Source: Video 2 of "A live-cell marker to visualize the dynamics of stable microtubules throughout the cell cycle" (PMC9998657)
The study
The authors build a fluorescent probe from a truncated human kinesin-1 (residues 1-560) with the G234A 'rigor' mutation, which makes the motor release microtubules very slowly, fused to two copies of mNeonGreen. They test which microtubules it binds in living cultured cells and whether it disturbs them.

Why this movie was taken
It is part of the basic live description of the probe. An untreated U2OS cell was transiently co-transfected with the probe and mCherry-tubulin (marks all microtubules); cells with low probe expression, seen as speckled decoration, were chosen. Part of one cell is filmed by TIRF microscopy at 37 °C, so only the region close to the coverslip is seen. Two panels show the same field in inverted grey (dark = bright signal). They are unlabelled; from the speckled pattern the left is very probably the probe and the right mCherry-tubulin. One frame per second for 1 min 10 s; printed clock is min:s. No scale bar is visible.

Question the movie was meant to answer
How do microtubules that carry the probe and microtubules seen only in the tubulin channel behave over about a minute?

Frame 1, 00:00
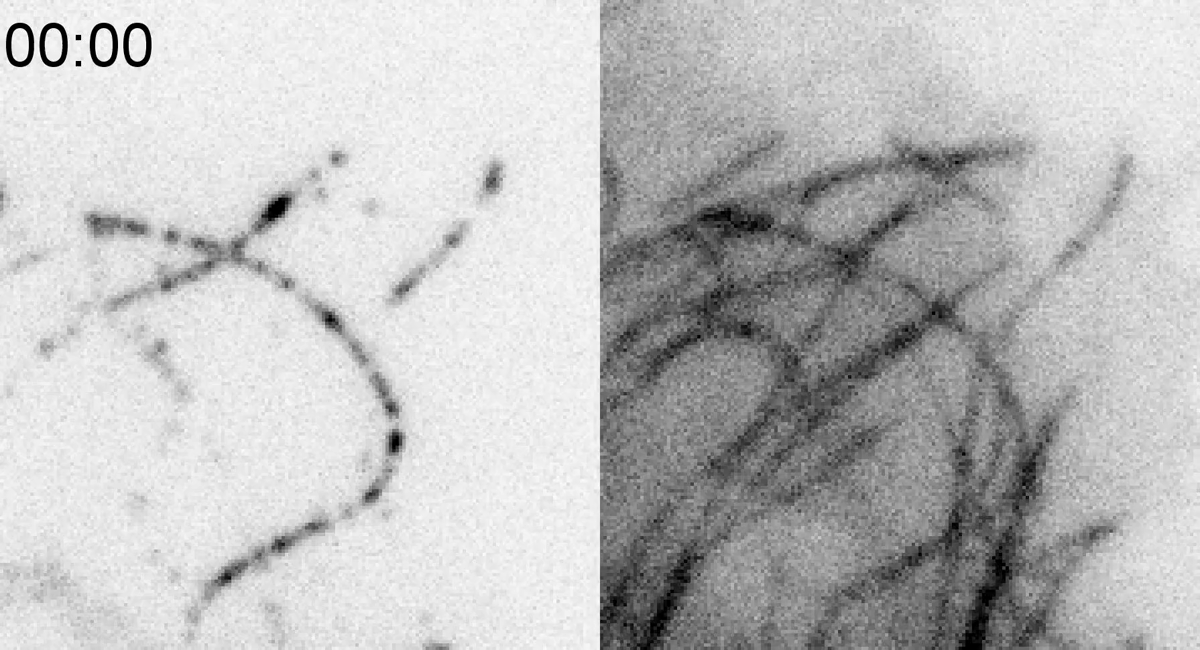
This is the outer part of a U2OS cell, where microtubules, hollow polymers of α/β-tubulin, run toward the cell edge and serve as tracks for motors. Most interphase microtubules are known to show dynamic instability: their plus ends grow by adding GTP-tubulin, then switch to rapid shortening, and typically turn over within minutes. A smaller subset lasts much longer and gathers modifications such as acetylation and detyrosination. Kinesin-1 is known from other work to favour this subset. The rigor motor should bind and stay rather than walk, so at low expression it could mark preferred microtubules without coating them.

At the start, the probe sits on only a few microtubules. It decorates a long, strongly bent one, another that crosses it, and a short stretch nearer the cell edge, all as uneven speckles, probably small numbers of motors on a sparsely occupied lattice. The mCherry-tubulin shows a much denser network, including a curved microtubule and thick bundles with little or no probe. Binding is therefore selective, because unoccupied lattice is plentiful close by. One frame cannot show whether the decorated microtubules are longer-lived; that requires following their ends and those of their undecorated neighbours. It also cannot separate a preference for stable microtubules from stabilization by the probe itself.

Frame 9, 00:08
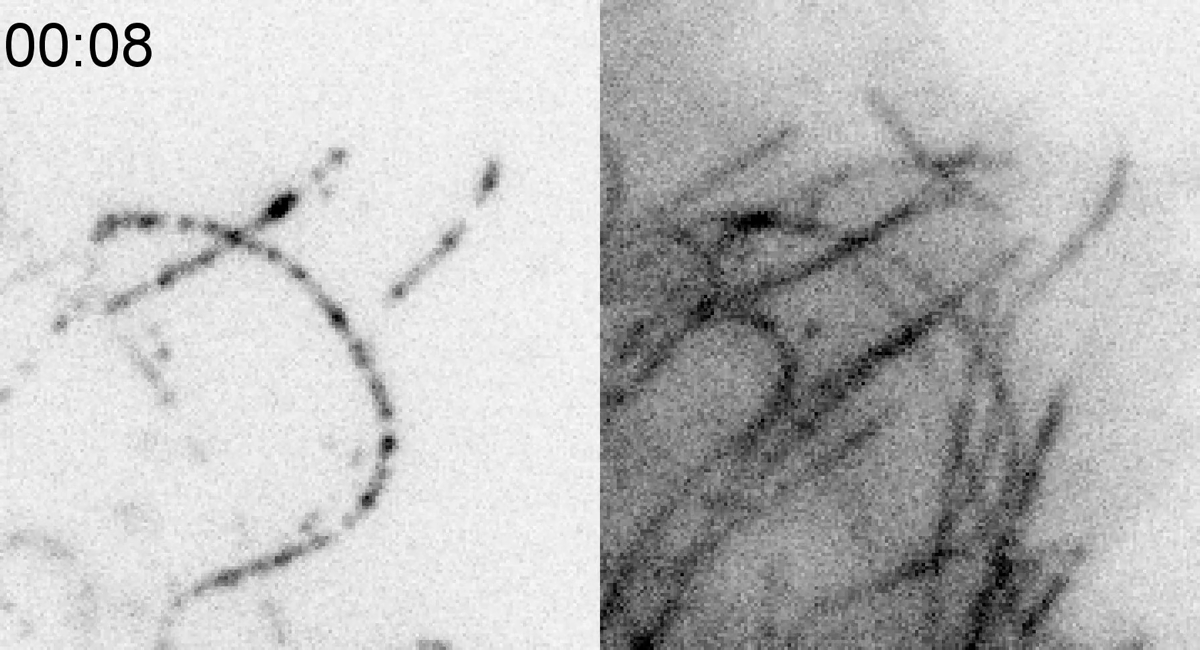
The probe-carrying microtubules stay intact while other parts of the network begin to remodel. The long bent microtubule shifts and changes curvature slightly, and its near end develops a small hook, yet its brightest speckles keep their order and spacing. The rigor motors therefore appear to stay bound to the lattice, acting as marks on it, and the microtubule is being bent or pushed, probably by motors or neighbouring filaments. The short decorated stretch near the edge hardly moves.

In mCherry-tubulin, a microtubule without visible probe extends stepwise toward the cell edge over these eight seconds, consistent with plus-end growth. Late in the interval, an undecorated segment between the bundles disappears and another tip lower in the field draws back, consistent with rapid shortening. Because TIRF sees only the coverslip region, moving out of focus could explain the sudden loss. This supports a difference in dynamics, but eight seconds is short, and cause and preference remain unresolved.

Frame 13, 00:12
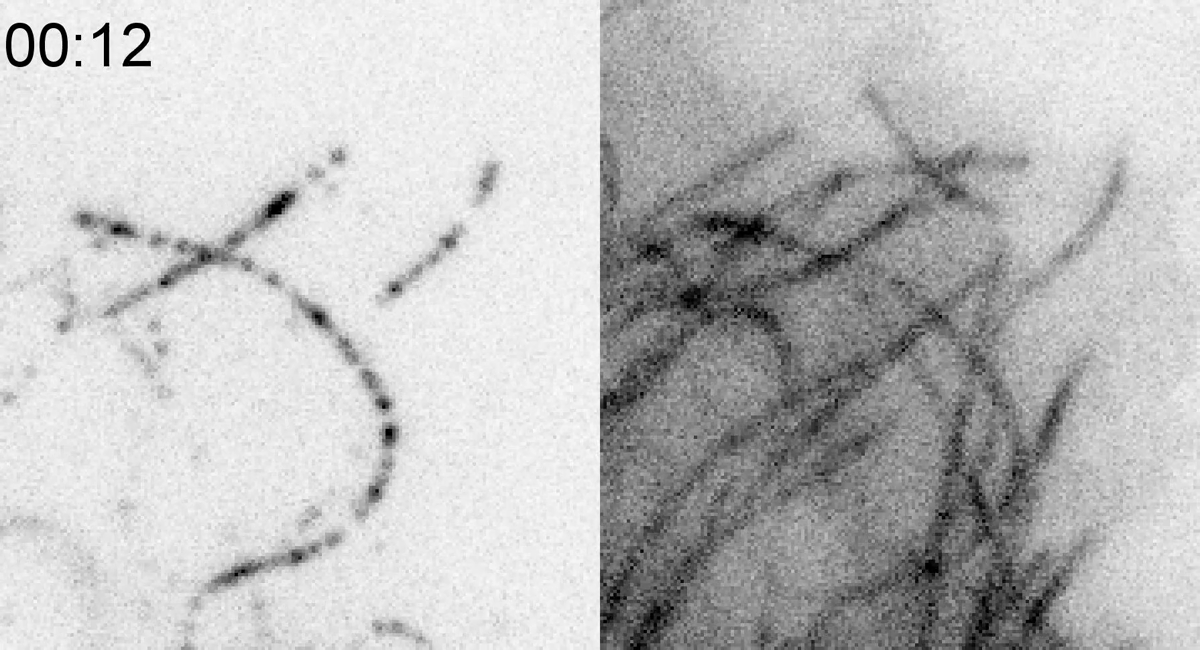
The probe-carrying microtubule is being moved and bent while remaining whole. Its hooked near end straightens and advances, and bright speckles farther along shift the same way in the same order. That fits the lattice sliding lengthwise with bound rigor motors, rather than its tip growing. Its lower part bows sharply for about two seconds, then springs back, as an elastic polymer would under a brief push or pull. The force is probably from cortical or cargo-bound motors, or actomyosin, but none is labelled. The short decorated stretch near the edge stays nearly still.

Among microtubules with little or no probe, one near the cell edge extends steadily outward, consistent with plus-end growth. The curved microtubule's lower arm fades and the neighbouring bundle thins; shortening, unbundling or leaving the TIRF layer could explain this. So decorated microtubules can move a lot without visibly growing or shrinking here, though four seconds cannot establish long-term stability.

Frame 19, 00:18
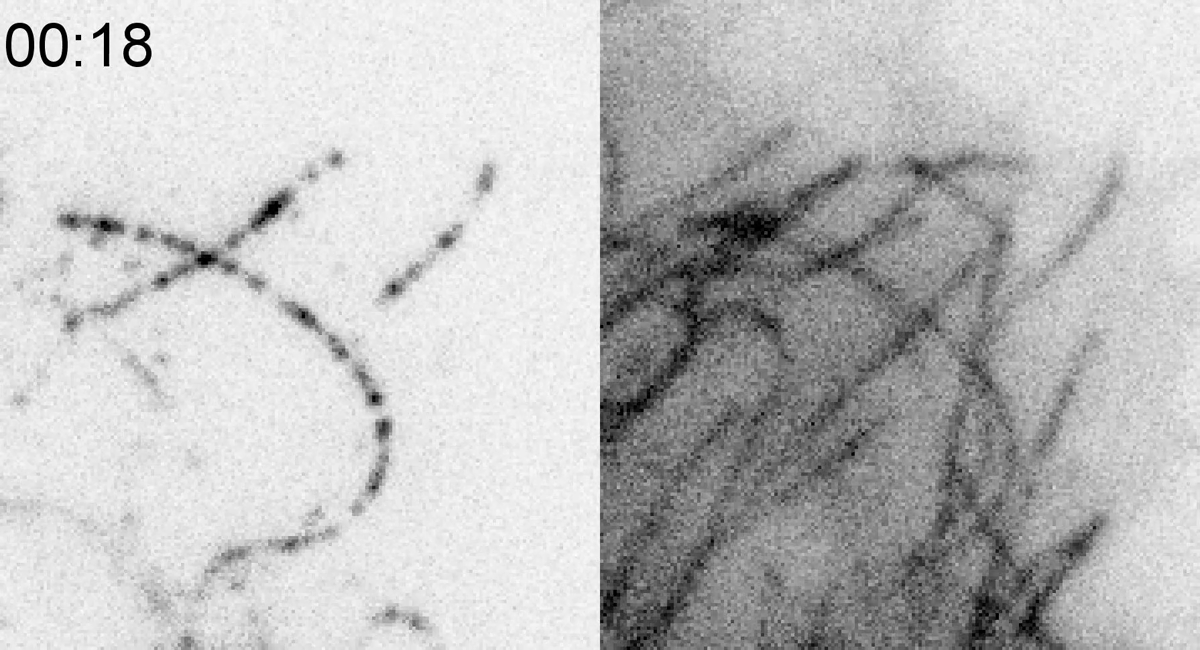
The clearest contrast so far appears here: an undecorated microtubule loses its end while the probe-carrying ones keep theirs. In mCherry-tubulin, the tip projecting beyond the network at the cell edge pulls back within about two seconds, then holds near a crossing with another microtubule. That fits catastrophe, rapid plus-end shortening and a pause, though the bent remainder means retrograde pulling could contribute. Nearby, a thick, undecorated bundle abruptly becomes one thin filament between 16 and 17 s, probably through loss of a partner by shortening or lifting out of the TIRF layer. Lower down, another tip edges outward, consistent with growth.

The long probe-carrying microtubule is deformed instead. Its lower arm bows around 14–15 s and relaxes by 18 s, while its once-hooked end and nearby speckles shift together by similar amounts, again indicating sliding with motors still bound. Its lower arm dims, so that end is less certain. The short decorated stretch barely changes. The link between probe and stability strengthens, but its cause remains open.

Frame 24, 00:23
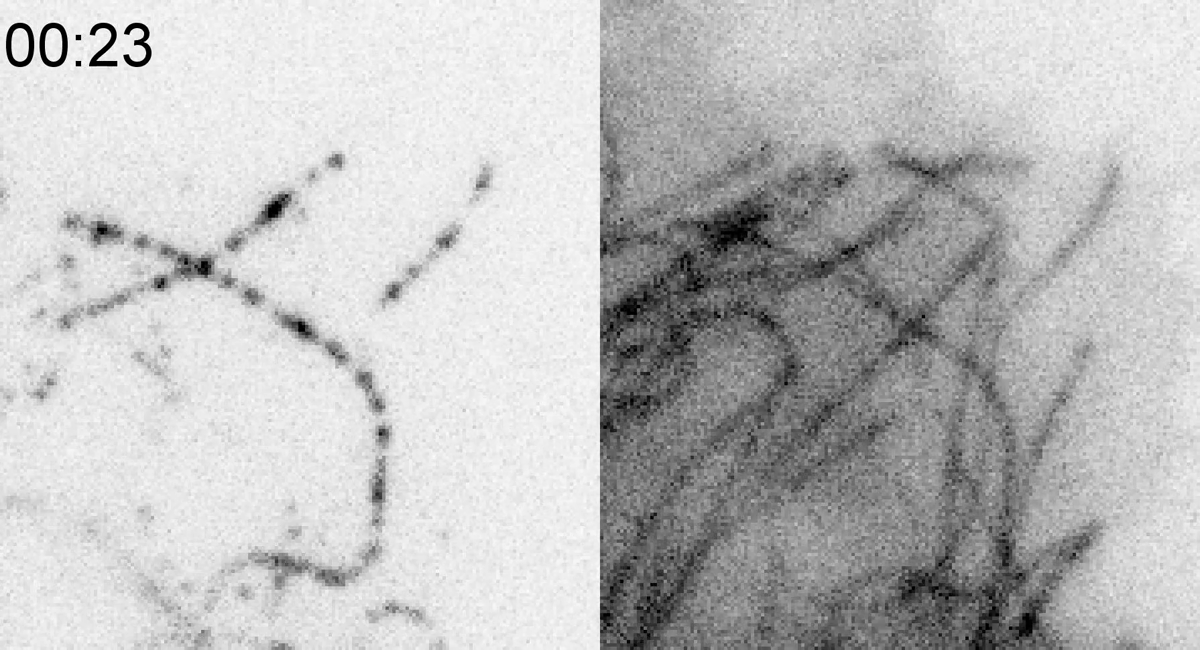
The long probe-carrying microtubule reverses its slide and buckles strongly without visibly breaking. Its speckles creep slightly farther inward until 22 s; then the upper end and the arc shift together toward the lower arm, in order, within the same second that the lower arm collapses into a tight corner with its far portion swept back toward the cell interior. The lattice is therefore being pushed into the fold, which favours lengthwise compression over a purely sideways pull; motors or actomyosin probably supply the force, but neither is labelled. mCherry-tubulin shows the same new bend, so the bound motors still mark one continuous lattice. The lower arm's signal recovers after 18 s, so the earlier dimming was more likely a change in height than loss of the end. The short decorated stretch hardly moves.

Among undecorated microtubules, the thick curved bundle dims and loosens between about 19 and 22 s but remains traceable, so unbundling or slight lifting explains it better than wholesale depolymerization. The neighbouring arched microtubule's faded arm reappears, so regrowth or return to the TIRF layer is possible. The decorated microtubules persist, and not every tubulin fading means depolymerization.

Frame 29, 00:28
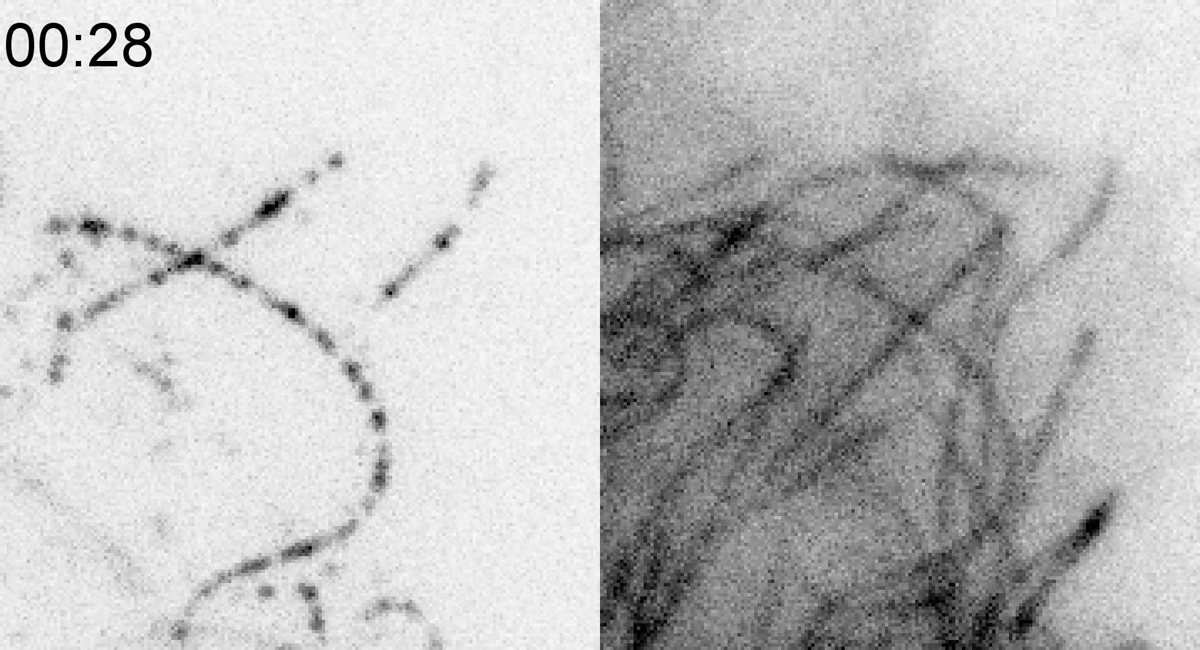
The long probe-carrying microtubule releases its fold while still sliding outward, then reverses and is drawn back inward. The sharp corner opens within a second, by 24 s, and the lower arm swings into a smooth arc, so the fold was elastic buckling rather than breakage. Upper-end and arc speckles keep moving toward the lower arm until about 25 s, then all shift inward together, most abruptly between 26 and 27 s. The order never changes, so rigor motors remain attached to one lattice whose net force changes sign within seconds, as opposing motors might produce. On the crossing microtubule, a previously separate speckled stretch lines up with its inner end at 26 s, forming a kink; it is probably the same filament bending. Below the lower arm, another short speckled stretch comes into view from 24 s, matched by tubulin, through entry into the TIRF layer or new binding. The short decorated stretch near the edge hardly moves.

Without visible probe, a tip at the cell edge creeps outward and the lower bundle's end advances, both consistent with plus-end growth. A thin filament also bridges a gap along the edge by 25 s, through growth or entry into the TIRF layer. Decorated microtubules still move without clear growth or shrinkage.

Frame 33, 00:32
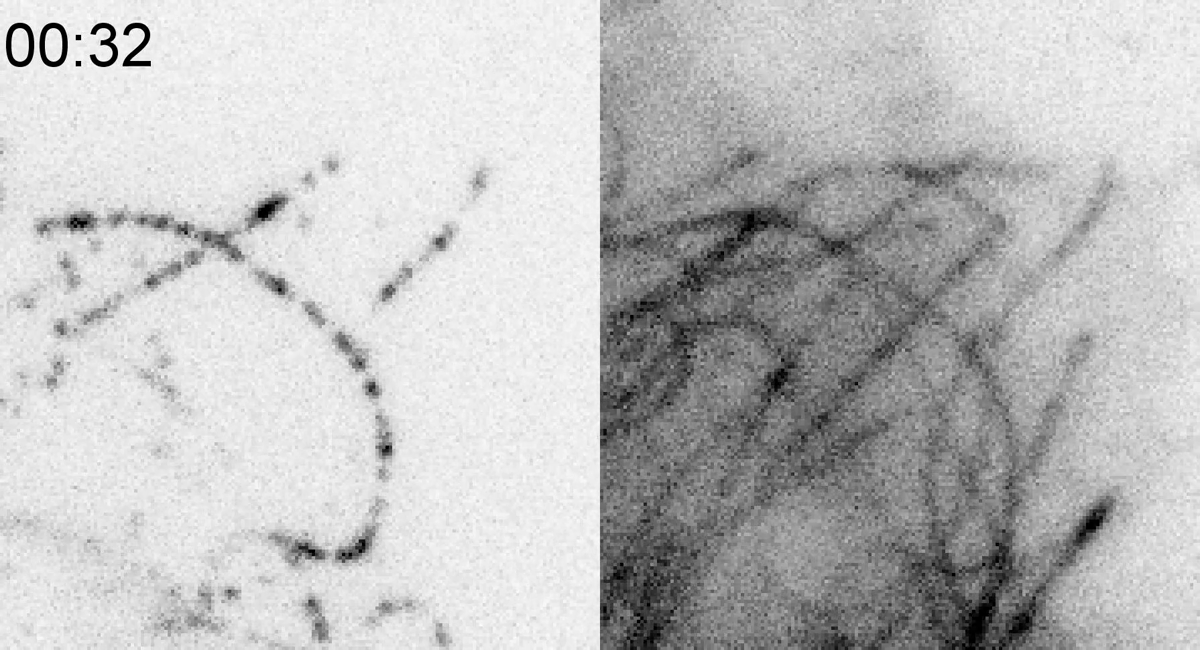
The long probe-carrying microtubule slides lengthwise toward its upper, inward end and drags its lower arm into a new fold. Speckles on the upper part, around the arc and along the lower arm all advance the same way in order, so the rigor motors are still riding one lattice. The fastest step here, between 29 and 30 s, coincides with the lower arm folding into a hook that tightens by 32 s, so pulling from the upper end and resistance below probably act together. The crossing microtubule barely moves as the long one slips past, which argues against a rigid link between them. Beyond the hook the arm fades, probably by leaving the TIRF layer, though shortening cannot be excluded.

The short decorated stretch near the edge keeps its length. In mCherry-tubulin, an undecorated limb running inward from a sharp bend beside it fades from about 29 s and is gone by 30 s, through depolymerization or lifting. Two other undecorated tips near the edge hold almost still, so lacking probe does not mean constant turnover; these may be paused. The lost limb fits the stability contrast but, with no retreating tip seen, adds little to it.

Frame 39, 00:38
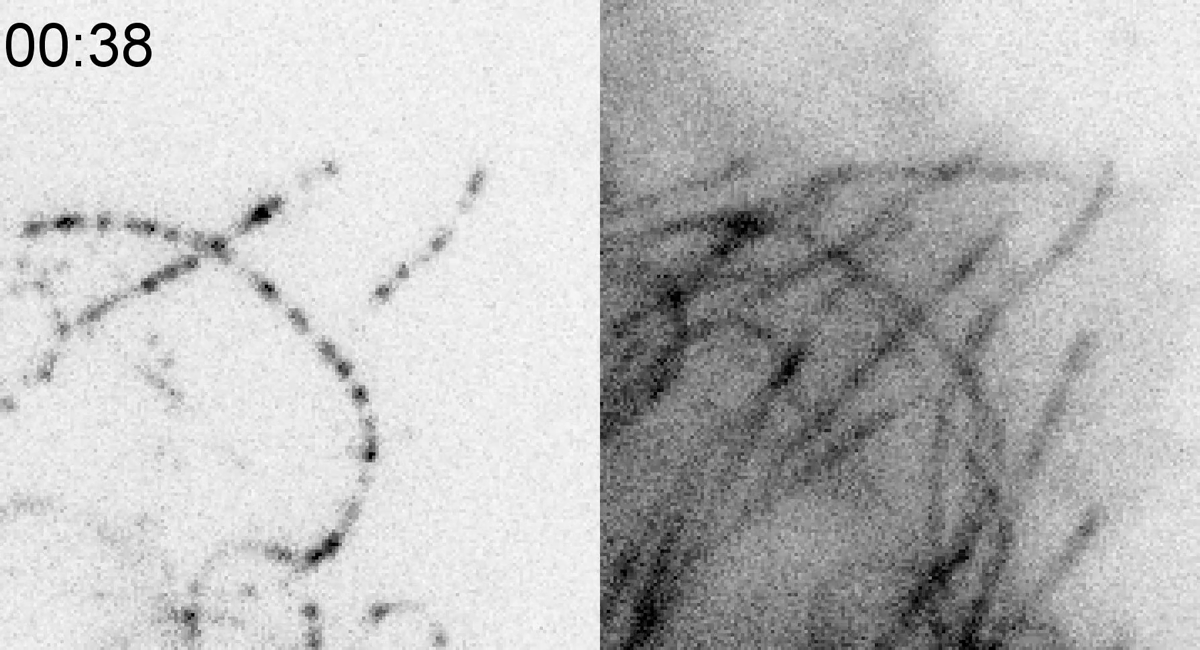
The long probe-carrying microtubule relaxes its hook and then swings sideways, so force on it changes direction within seconds. The arc bulges toward the cell edge until about 34 s, then moves inward by 38 s while the hook opens into a gentler bend. Speckles keep their order, so the rigor motors still ride one intact lattice, and the upper end shifts farther inward. A faint probe trace continues beyond the hook at 33 and 38 s, favouring height change over shortening for the earlier fading. The short decorated stretch keeps its length.

Without visible probe, the bend joining two microtubules or segments near the edge disappears between 33 and 35 s, and the thick lower bundle thins by 35 s with its outer tip in place. Partner shortening is plausible, but lifting could do the same. The filament along the edge lengthens, mainly after 36 s, consistent with growth, though the quick last step may be entry into the TIRF layer. The stability contrast holds; its cause remains open.

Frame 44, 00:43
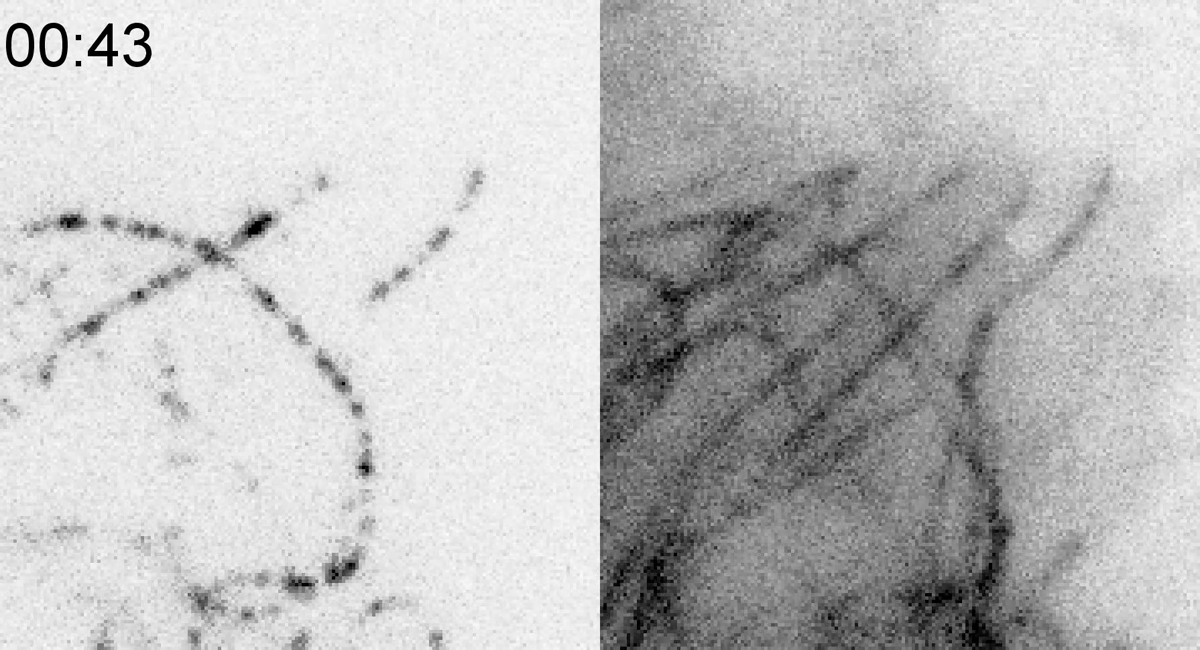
Undecorated microtubules now give the clearest view yet of end-on shortening. In mCherry-tubulin, the filament that had lengthened along the cell edge retreats in successive steps from 39 s, losing much of its visible length by 43 s. A neighbour near the edge shrinks from its outer tip and is gone by 42 s, and another below it starts to draw back at 43 s. This progressive loss from the tip fits catastrophe and depolymerization better than lifting out of the TIRF layer. Meanwhile, at least one undecorated tip advances outward, consistent with plus-end growth.

The short decorated stretch keeps both ends, and its outer end matches a steady tubulin tip while neighbours shrink. Tubulin continues inward past the probe, so the motors may occupy only part of this microtubule. The long decorated microtubule slides slightly back toward its lower arm, speckles in order, as its bend sharpens and moves outward. The crossing one shifts inward and its kink straightens. The stability contrast is stronger, but still correlative.

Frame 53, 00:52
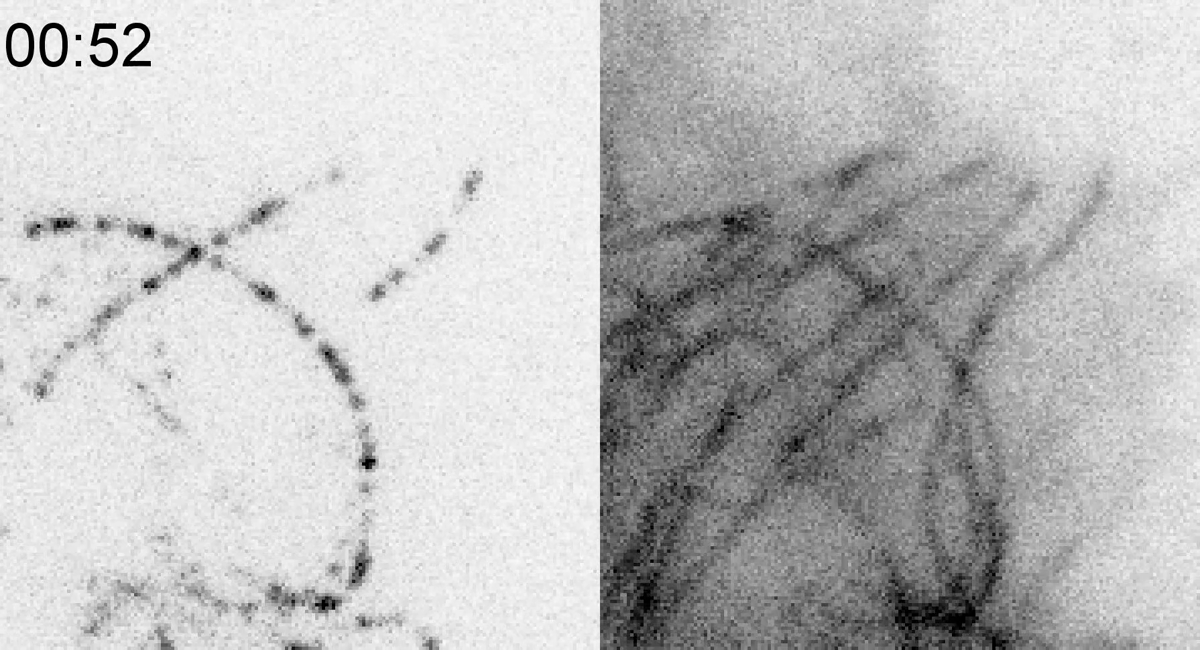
The undecorated microtubules near the cell edge now return mainly to growth. In mCherry-tubulin, the two uppermost tips end farther out than at 43 s, and the tip that had begun to draw back extends again by 52 s. That fits rescue, the switch from shortening to renewed GTP-tubulin addition. A new undecorated tip emerges beside the inner part of the short decorated stretch at about 45-46 s and edges outward. The lower filament along the edge becomes clearer at about 48 s and lengthens, but fades at 52 s, so regrowth and a change in height both remain possible.

The long probe-carrying microtubule is comparatively quiet: most speckles along the arc hardly slide, while its lower corner eases and the lower arm settles away from the arc. The crossing microtubule opens a gap in its probe signal near its inner end at 46 s, then refills by 50 s without visible loss of that end, which fits patchy binding or height change better than breakage. The short decorated stretch keeps its ends; its tubulin, continuing inward, straightens and now appears to cross the long microtubule. Decorated ends thus persist through a neighbour's shrink-and-regrow cycle, though cause stays unresolved.

